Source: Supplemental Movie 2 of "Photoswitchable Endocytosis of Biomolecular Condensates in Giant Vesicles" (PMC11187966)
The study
The authors bring giant unilamellar vesicles (GUVs), cell-sized lipid sacs, into contact with droplets (condensates) of the soybean protein glycinin. There are no living cells. The membrane is an equal mix of POPC and azo-PC, a lipid switched by UV light (365 nm) from its trans to its cis form and back by blue light (458 and 476 nm lasers).

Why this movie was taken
It follows one GUV-condensate pair of comparable sizes under changing light. Green is the membrane (0.1 mol% Atto-647N-DOPE); magenta is the condensate (dye SRB). Single panel, a confocal cross-section. The solution is sucrose inside the vesicle and salt outside. The clock reads min:s, 00:00 to 01:08, over 54 frames (about 1.3 s apart on average). Labels at the top show the light in use. The paper gives UV on at 14 s and blue at 49 s for this pair, but the last frame is labelled UV, so rely on the printed labels. Scale bar 5 µm.

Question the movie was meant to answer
Does changing the light alter the shapes of the vesicle and condensate or the contact between them, and if so, how and how fast?

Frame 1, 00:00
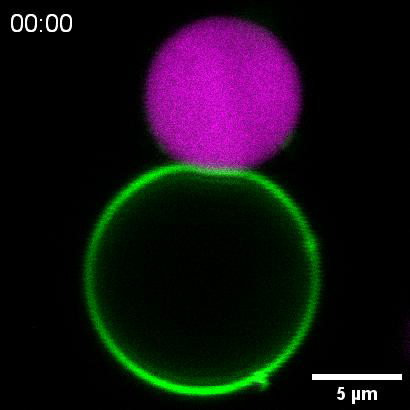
The system is a two-part model of how a protein condensate sits on a membrane: a glycinin droplet, liquid-like and held together by weak protein-protein attractions, touching a vesicle bounded by one lipid bilayer around a sucrose lumen. Three forces set their shapes: the droplet's interfacial tension, which favours a sphere; adhesion between protein and lipid, which favours a larger contact; and membrane tension, which resists the bending and stretching that contact requires. A closed vesicle can wrap a droplet only if it has spare area, because its volume is nearly fixed by osmotic balance over seconds. Azo-PC makes that area adjustable: in other work, UV-driven trans-to-cis switching bends the lipid tail, raises the area of giant vesicles by up to about 20% and softens the bilayer, and blue light reverses the area change (PMC10625111). The experiment asks whether this changes the wetting.

At present the droplet wets the vesicle only weakly. No light label is printed, so the azo-PC is presumably mostly trans. The droplet (8.4 µm) and vesicle (about 12.6 µm) both remain nearly spherical, joined by a patch roughly 3 µm wide where the membrane is slightly dented inward. The smooth, round contour suggests a fairly taut membrane, although a small tag on the far side and a faint bead on the side wall may store a little lipid. The SRB-labelled protein stays outside the lumen.

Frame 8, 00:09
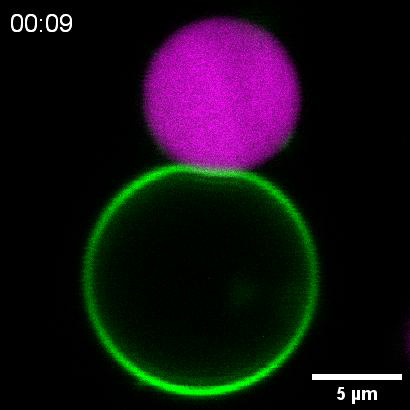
The pair stays at its dark-state equilibrium: over 9 s with no light label, the droplet and vesicle keep their size, rounded shape and narrow, slightly dented contact. Adhesion, interfacial tension and membrane tension therefore appear balanced, and this stability is the baseline for any later light response.

The bilayer itself is fluid and carries several mobile lipid structures. The lower tag leaves the imaged section, a bead slides about 2 µm down the outer face of the side wall between 0 and 3 s, and another bright patch appears lower on that wall at 6 s before it too disappears. These are probably small outward buds or short tubes diffusing along the membrane and through the focal plane, although attached lipid debris is possible. If they are connected to the bilayer, they hold some reserve area despite the smooth contour. The faint spot in the lumen at 7–9 s shows that the vesicle may hold a small internal membrane body before any UV.

Some lipid also rests on the protein: faint membrane-dye spots sit on the droplet's free surface just above the contact from the first frame and barely move, so they are probably small vesicles or lipid adsorbed to the droplet.

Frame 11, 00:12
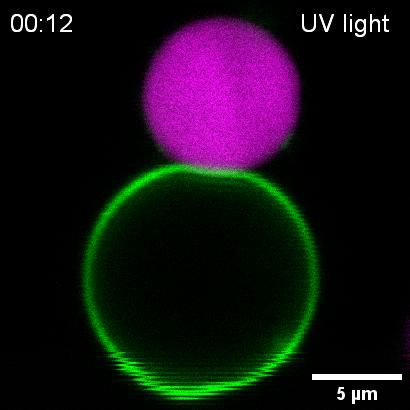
UV light is only now reaching the azo-PC, so this frame shows the wetting just before any response. The droplet stays round, and the narrow, slightly dented contact is unchanged. The frame is built up line by line from the droplet to the vesicle's base, and a faint rise in background that marks the UV begins only in the lowest sixth of it; the droplet and the contact were therefore recorded in the dark. Isomerisation has probably begun in the last moments, since azobenzene molecules switch far faster than a frame once they absorb light, but the yield builds up with dose.

The lower membrane breaks into sideways steps from one scan line to the next, starting exactly where the UV background appears. This could be the first shaking of a bilayer gaining area: in a companion movie, vesicles of the same lipids without droplets buckle into smooth waves in the first UV frame. However, the steps here alternate every few lines, within milliseconds, too fast for whole-vesicle undulations, so vibration as the UV switches on is at least as likely.

Just before UV, two bright outward beads sit on the lower membrane at once, at 11 s, confirming more than one mobile structure. Whether they are continuous with the bilayer, and so can supply area, remains unknown.

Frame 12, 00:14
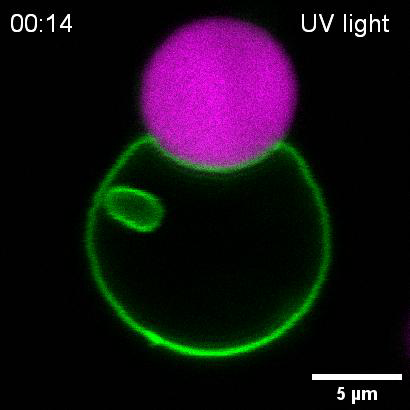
The membrane has used newly gained area to wrap the droplet: UV arrived only at the end of the last frame, so in roughly 0.7 s the contact has widened from about 3 to 7 µm. The droplet keeps its size while the bilayer moulds into a cup about 1.5 µm deep beneath it. The vesicle's far pole moves about 2 µm toward it, and its flanks bulge slightly. Membrane tension has probably collapsed as azo-PC became cis and its tails took up more area, letting adhesion pull the slack bilayer around the droplet until interfacial tension balances it. The speed fits other work, where azo-PC vesicles deform with a time constant near 0.5 s under UV, set by vesicle mechanics rather than by the molecules (PMC10625111). A softer bilayer or a change in protein-lipid affinity could contribute; glycinin does wet loosely packed membranes more strongly (PMC11926106), but affinity alone would not supply area.

The membrane also appears to have more area than the contact uses, because an elongated pocket about 3 µm long now projects inward from the side wall. It is probably a new inward bud: in the companion movie, vesicles of the same lipids without droplets also put out inward buds within a second or two of UV. Its neck is unresolved, so an internal vesicle drifting into focus remains possible. One bright outer structure persists, so external reserves were not all consumed. The scan-line shaking has stopped under continuing UV and was therefore transient.

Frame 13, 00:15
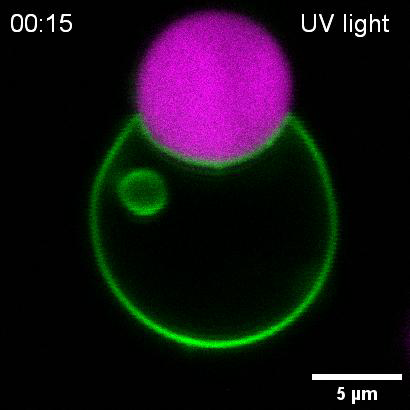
The membrane is still spreading over the droplet under UV, so wrapping was not complete at the last frame. In about a second, the contact widens from roughly 7 to 8.5 µm and the cup deepens from about 1.5 to 2.5 µm, covering about a third of the droplet's surface instead of a fifth. The droplet stays nearly round and the pair's overall length hardly changes. The bilayer rim therefore climbs the droplet, level on both sides, drawing the vesicle's upper flanks into straighter, converging walls, a teardrop shape. Continued trans-to-cis switching probably supplies area while adhesion pulls the rim upward; relaxation of slack gained earlier could also contribute.

The internal pocket now appears as a round profile about 2.7 µm across, separated from the wall by about 1 µm. It may have rounded up on a narrow neck outside this plane, detached, or always been a free internal vesicle; its hazy interior suggests an off-centre section. The outer bright structure is no longer visible, but whether its lipid was absorbed or merely moved out of focus is unclear.

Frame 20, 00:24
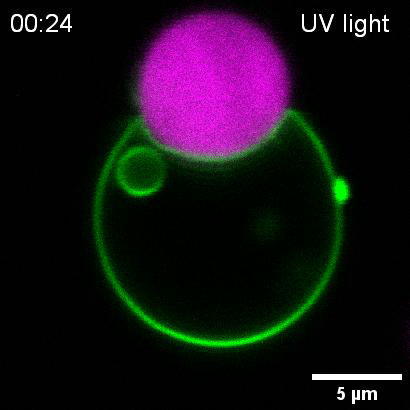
The pair has settled into a new UV-state balance: after rapid wrapping by 15 s, the contact stays about 8.5 µm wide for the next 9 s, and the small change in cup depth could come from slight tilt or drift. The azo-PC has probably reached its photostationary cis/trans mix, so UV supplies no more area, with adhesion balancing interfacial and membrane tension.

Spare lipid seems to remain outside the contact. The internal vesicle keeps its diameter while sitting near the wall, and at 16 and 22 s a small membrane body lies between them. This favours a tethered inward bud, but does not prove it, because diffusion alone could keep it this close. A bright outer structure reappears at 16 s and travels about 6 µm along the flank toward the droplet before edging back, so the earlier disappearance need not mean absorption. If these structures connect to the bilayer, lack of area may not be what stops the wrapping.

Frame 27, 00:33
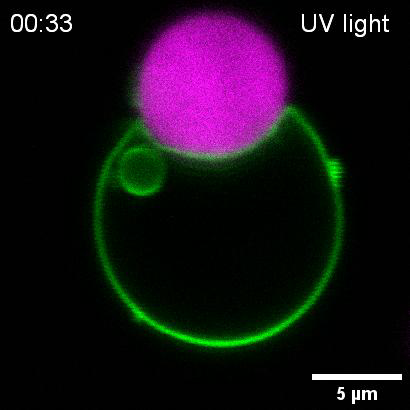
The UV-state wetting holds steady: 18 s after the rapid wrapping ended, the contact is still about 8.5 µm wide and the vesicle keeps its teardrop shape. The droplet's section is about 3% narrower than at 15 s, most likely because the pair is drifting slightly through the focal plane. A plateau this long under continuing UV supports a completed photoswitch and a mechanical balance, rather than slow spreading still limited by viscosity.

The lipid outside the contact stays mobile without visibly feeding it. The internal vesicle remains about 2.7 µm across, nested in the corner between wall and cup, and shifts by less than about 1 µm, toward the cup at 28 s and back. A free sphere of this size in watery fluid should wander roughly 3 µm over 18 s, so a tether to the wall now looks more likely, although buoyancy or crowding in this corner could also hold it. Small bodies appear inside at 25 s, beside it and near the opposite lower wall, then leave the section. The outer structure on the flank is faint or missing from 29 to 32 s and returns about 1 µm nearer the droplet, so it was probably out of focus rather than absorbed.

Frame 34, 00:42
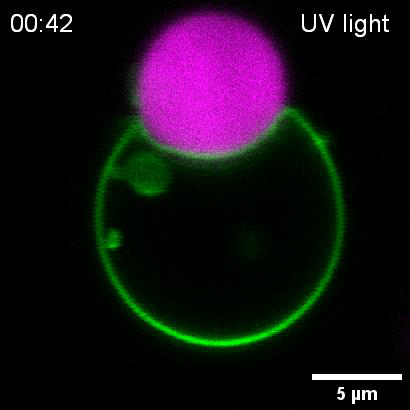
The wetted state is still in balance. Through 42 s, 27 s after rapid wrapping ended, the contact stays about 8.5 µm wide and the teardrop shape is unchanged, so continued UV gives no measurable further spreading.

The lipid outside the contact keeps moving without being drawn into it. The outer structure slides about 2 µm up the flank between 36 and 38 s, comes within about 1.5 µm of the contact rim at 40 s, then drifts back as it dims. It is probably diffusing along the fluid bilayer, since a steady pull into the contact should not reverse.

A narrow membrane body links the internal vesicle to the wall at 34, 36 and 42 s, strengthening the case for a tethered bud, though an open neck is unproven. Its rim gives way to a hazy disc by 40 s, probably because it shifted axially and the section now grazes its cap. A smaller internal body appears about 2 µm from the wall at 38 s and reaches it by 42 s, more likely by drifting than by newly budding there.

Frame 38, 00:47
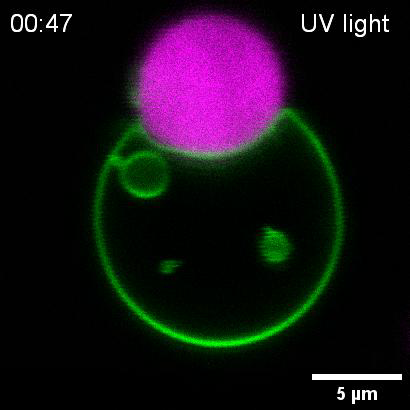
The wetted state is still balanced at 47 s, about 32 s after rapid wrapping ended: the contact remains near 8.5 µm and the teardrop shape persists, so UV is giving no measurable further spreading. The cup is slightly shallower than at 15 s (about 2.2 against 2.5 µm) and the droplet's section a little smaller (8.0 against 8.3 µm). Slow drift through the focal plane is the likeliest reason, although the wetted underside, now flatter than the free surface, hints that the taut contact presses slightly into the liquid protein.

Inside the lumen, smaller membrane bodies are far more mobile than the internal vesicle. The one beside the wall fades at 44 s, is out of section at 45 s, and reappears about 1.5 µm from the wall at 46 s. If it is the same body, it travels about 3 µm into the lumen by 47 s, so reaching the wall did not mean merging with it. A larger body, nearly 2 µm across, brightens and dims near the opposite side, probably by moving through the focal plane rather than forming now. Both could be free or on long, unseen tethers.

The 2.7 µm vesicle, by contrast, stays put. Its rim returns and a narrow link to the wall is distinct at 47 s, the clearest support yet for a tethered bud, although an open neck remains unresolved.

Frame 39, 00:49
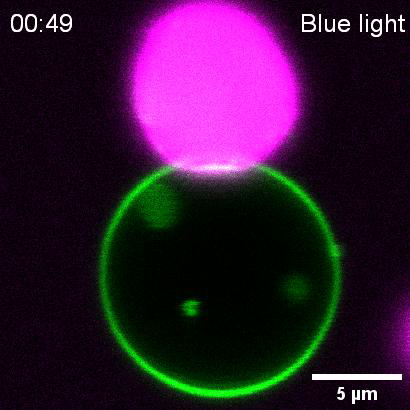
The membrane is now letting go of the droplet, reversing most of the UV-driven wrapping between two successive frames, within about a second and so about as fast as wrapping occurred. The contact narrows from about 8.5 to between 4 and 5 µm, the deep cup flattens to a shallow dent, and the teardrop-shaped vesicle rounds up as its far pole moves nearly 3 µm away. Blue light has probably returned much of the azo-PC to trans, shrinking lipid area at nearly fixed lumen volume; the resulting tension overcomes adhesion and pulls the bilayer off the protein. In other work, azo-PC vesicles recover under blue light with a time constant of about 0.3 s (PMC10625111), which fits this speed.

The droplet looks egg-shaped, narrowing toward its remaining contact. Adhesion may still be pulling on the liquid protein, but the droplet is also being carried down by about half a micrometre as it is scanned, which alone would stretch its image, so the shape is weak evidence for a pull. The contact remains wider than in the dark state. The droplet's brightness and apparent swelling come from extra SRB excitation by the blue lasers, which saturates its signal; the dim image it leaves in the membrane-dye channel has not widened.

The internal vesicle persists as a hazy disc near the wall, so retraction has not visibly reabsorbed it.

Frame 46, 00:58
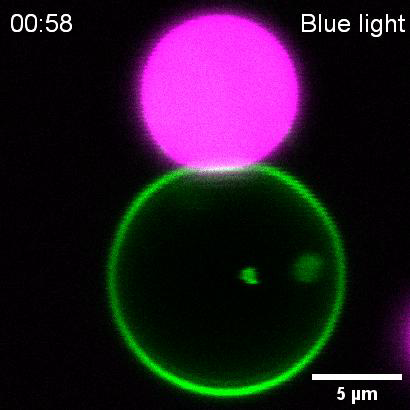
The droplet and vesicle are settling into a blue-light balance close to their starting state, so the UV-driven wrapping is largely reversible. Most of the release was over by 49 s; the contact then narrows by a further 0.5–1 µm by about 55 s and holds near 3.5 µm, almost flat beneath a round droplet. Measured alike, it ends only about 0.5 µm wider than in the dark. The vesicle is near-spherical and still tightening, from 12.9 µm across at 50 s to 12.75 µm now, against 12.6 µm in the dark. These small excesses may reflect residual cis azo-PC, since blue light does not return every molecule to trans, although droplet glare blurs the contact.

The droplet is round again from 50 s: interfacial tension rounded the liquid protein, or the 49 s shape was distorted by movement during the scan. Its apparent swelling recedes as the glare drops after 51 s, while its true diameter stays about 8.4 µm.

The internal vesicle drifts about 2 µm toward the contact and blurs out by 58 s without visibly shrinking, suggesting it left focus. Reabsorption is not excluded: in vesicles of the same lipids without droplets, most UV-induced inward bodies vanish under blue light. Its new mobility weakens the case for a short tether. Other internal bodies persist, so retightening has not consumed all the lipid inside.

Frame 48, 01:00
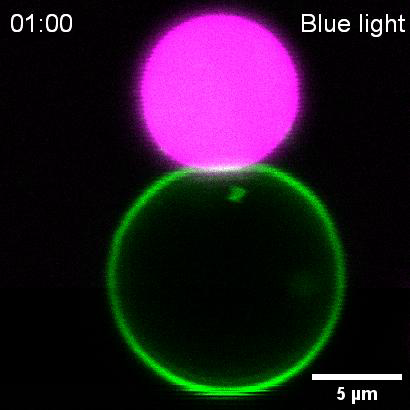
The blue-light wetting balance is still holding, but the illumination changes while this frame is scanned. The contact stays near 3.5 µm beneath a round droplet, and the vesicle remains near-spherical, so no new wrapping is visible. None is expected yet: the background drops about 70% of the way down the scan, when the blue lasers go off, and the faint UV background returns only in the last tenth, at the vesicle's base. Droplet and contact were both recorded before this, although the label still reads blue. The neighbouring droplet disappears because it lies below the level where the extra SRB excitation ended.

The lower membrane again breaks into sideways steps, as at 12 s, and again only where UV begins. The steps do not start when the blue lasers switch off, which favours brief mechanical vibration from the UV source over area-driven undulations on both occasions.

In the lumen, a roughly 1 µm membrane body moves about 4.5 µm toward the contact in 2 s, so it is probably free, perhaps carried by flow. A larger hazy body near the wall fades while the adjacent bilayer stays bright, more likely leaving focus than merging.

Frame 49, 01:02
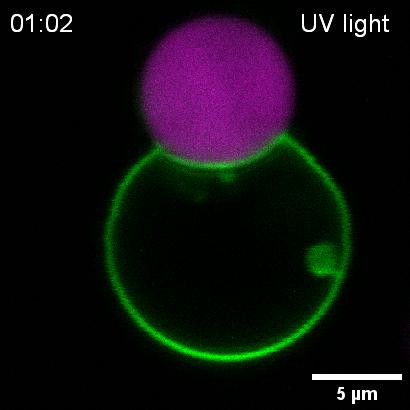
The membrane is wrapping the droplet again, so the light-controlled wetting is repeatable in this pair. UV returned only at the very end of the 60 s frame, yet within roughly 0.6 s the contact has widened from about 3.5 to 7 µm and the bilayer forms a cup roughly 1.3 µm deep around a nearly round droplet. The far pole has moved about 2 µm toward it while the flanks bulge slightly. This closely matches 14 s in size and speed, as expected if renewed trans-to-cis switching supplies area and lowers tension until adhesion wins. The rim stands about 0.7 µm higher on one side; some of this follows from the tilt of the pair's axis, and the rest may mean that spreading is uneven and not yet balanced. The protein's SRB signal is about 40% dimmer than before blue light, but the droplet keeps its size, so dye bleaching is likelier than protein loss.

A hazy body nearly 2 µm across now meets the side wall, joined along its lower edge. UV may have created or enlarged an inward bud, but a faint body was nearby at 60 s, so a return to focus is at least as likely. The smaller body near the contact now lies just beneath the cup, without visibly merging.

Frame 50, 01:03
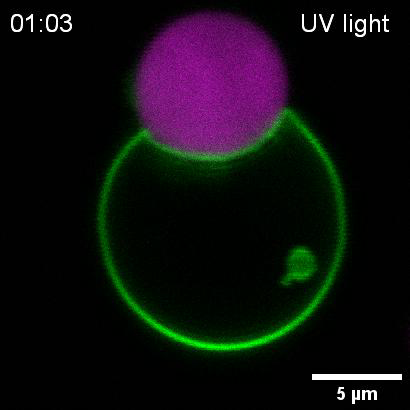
The membrane is still wrapping the droplet, repeating the second phase of the first UV response. In about a second the contact widens from roughly 7 to 8 µm and the cup deepens from about 1.3 to 2 µm, close to the state at 15 s. The droplet's free surface stays round, while its wetted underside is flatter, as if the tensioned bilayer presses slightly into the liquid protein. The pair's overall length changes little, so the bilayer rim climbs the protein surface, probably as azo-PC continues switching to cis and slack is relaxed by adhesion. The rim's lead on one side has grown to nearly 1.2 µm. The pair's axis is now tilted by about 5°, which accounts for roughly 0.7 µm of this, so any uneven spreading is smaller than it looks.

The internal body, about 1.7 µm across, now lies roughly 1 µm from the wall, with a short tail pointing into the lumen. The join seen at 62 s was therefore probably a touch or a flexible link rather than a broad-based bud; a tether outside this plane remains possible. The smaller body beneath the cup is no longer visible, either absorbed or out of focus.

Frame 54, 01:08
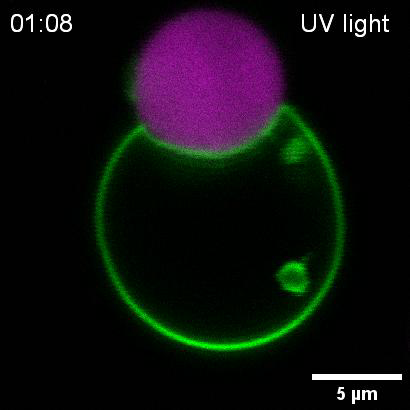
The UV-state wetting has settled again: over the last 5 s the contact stays near 8 µm wide and the cup about 2 µm deep, so spreading was essentially complete by 63 s. As in the first UV period, azo-PC has probably reached its photostationary mix, leaving adhesion balanced by interfacial and membrane tension. The contact is marginally narrower than the earlier 8.5 µm, close to measurement error. In this pair, light therefore sets the wetting reversibly, within a few seconds each way.

The rim remains about 1 µm higher on one side after spreading has stopped. Most of this follows from the pair sitting tilted by about 5°, which predicts some 0.7 µm; the remaining few tenths could come from local pinning or an off-axis contact, but are near the measurement limit.

A faint body reappears beneath the cup at 64 s, suggesting the one there earlier had left focus rather than been absorbed. The larger internal body moves under 2 µm while its tail swings from the lumen toward the wall, without visibly reaching it, so a tether remains unproven. Another body comes into view below the rim, probably drifting into focus.

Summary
A liquid glycinin droplet adheres to a vesicle, but wrapping it requires spare membrane. Volume is nearly fixed over seconds, so azo-PC probably controls wrapping by changing lipid area and hence tension.

Without labelled light (0–11 s), both bodies stayed near-spherical, with a contact about 3 µm wide. UV arrived late in the 12 s frame, after the contact had been recorded. By 14 s the membrane had formed a cup around the droplet and the contact was 7 µm wide. It reached about 8.5 µm at 15 s and held there through 47 s as the vesicle became teardrop-shaped. At 49 s, under blue light, the contact fell to 4–5 µm. It settled near 3.5 µm by about 55 s, within about 0.5 µm of the dark value, with the vesicle round again. UV returned at the end of the 60 s frame; rewrapping was visible at 62 s (7 µm) and stable near 8 µm from 63 to 68 s.

The droplet stayed nearly round, apart from a slightly flattened wetted underside under UV and an egg-shaped image at 49 s that its movement during the scan can explain. The membrane did most of the deforming. Larger membrane bodies appeared in the lumen during UV and some persisted through blue light.

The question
Yes: changing the light alters both the contact and the vesicle's shape. UV widens and deepens the contact, most of it in under a second and the rest within 2–3 s, twice. Blue light reverses most of this within about a second (47–49 s) and nearly all by about 55 s. The droplet changes little. The plateaus at 15–47 s and 63–68 s indicate that light sets a balance rather than triggering endless spreading.

The movie answers the question clearly for this pair, although frame spacing limits the rates. It answers the mechanism only partly. Rotating the vesicle's outline about the pair's axis suggests nearly 20% more area under UV, like the rise of up to 20% measured on azo-PC vesicles in other work (PMC10625111), but the apparent volume also rises by over 10%, so one section cannot settle it. Tension and protein-lipid affinity were not measured, and the movie has no azo-PC-free control; in other work, pure POPC vesicles did not respond to UV (PMC10625111).

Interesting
First, sizeable internal membrane bodies appeared after UV, and wrapping stopped while they remained. In the study's movie of vesicles without droplets, inward bodies in eight vesicles roughly doubled within two seconds of each UV exposure and mostly vanished under blue light, so UV alone can make them. If connected to the bilayer, they store area that adhesion does not recruit. Confidence is high that UV drives such budding in this membrane, moderate that the 2.7 µm vesicle here is a bud, low that its neck is open; a faint lumen spot at 7–9 s also preceded UV. Fast 3D imaging and bleaching-recovery across the necks would test this.

Second, the membrane rim stood higher on the same side at 42 s and again at 68 s, by about 1 µm. Tilt of the pair by 3–5° accounts for over half of this; local pinning or an uneven droplet surface could explain the rest. Confidence in a real asymmetry is low. 3D imaging over repeated cycles, with fresh and aged droplets, would test it.

Third, faint membrane-dye signal sat on the droplet's free surface from the first frame, before any UV, and beside it during both UV periods. Small attached vesicles or lipid adsorbed on the protein could explain it, so some lipid reached the protein without light. Confidence is moderate that it is lipid, low on its form. Z-stacks and droplets exposed to dye without vesicles would help.

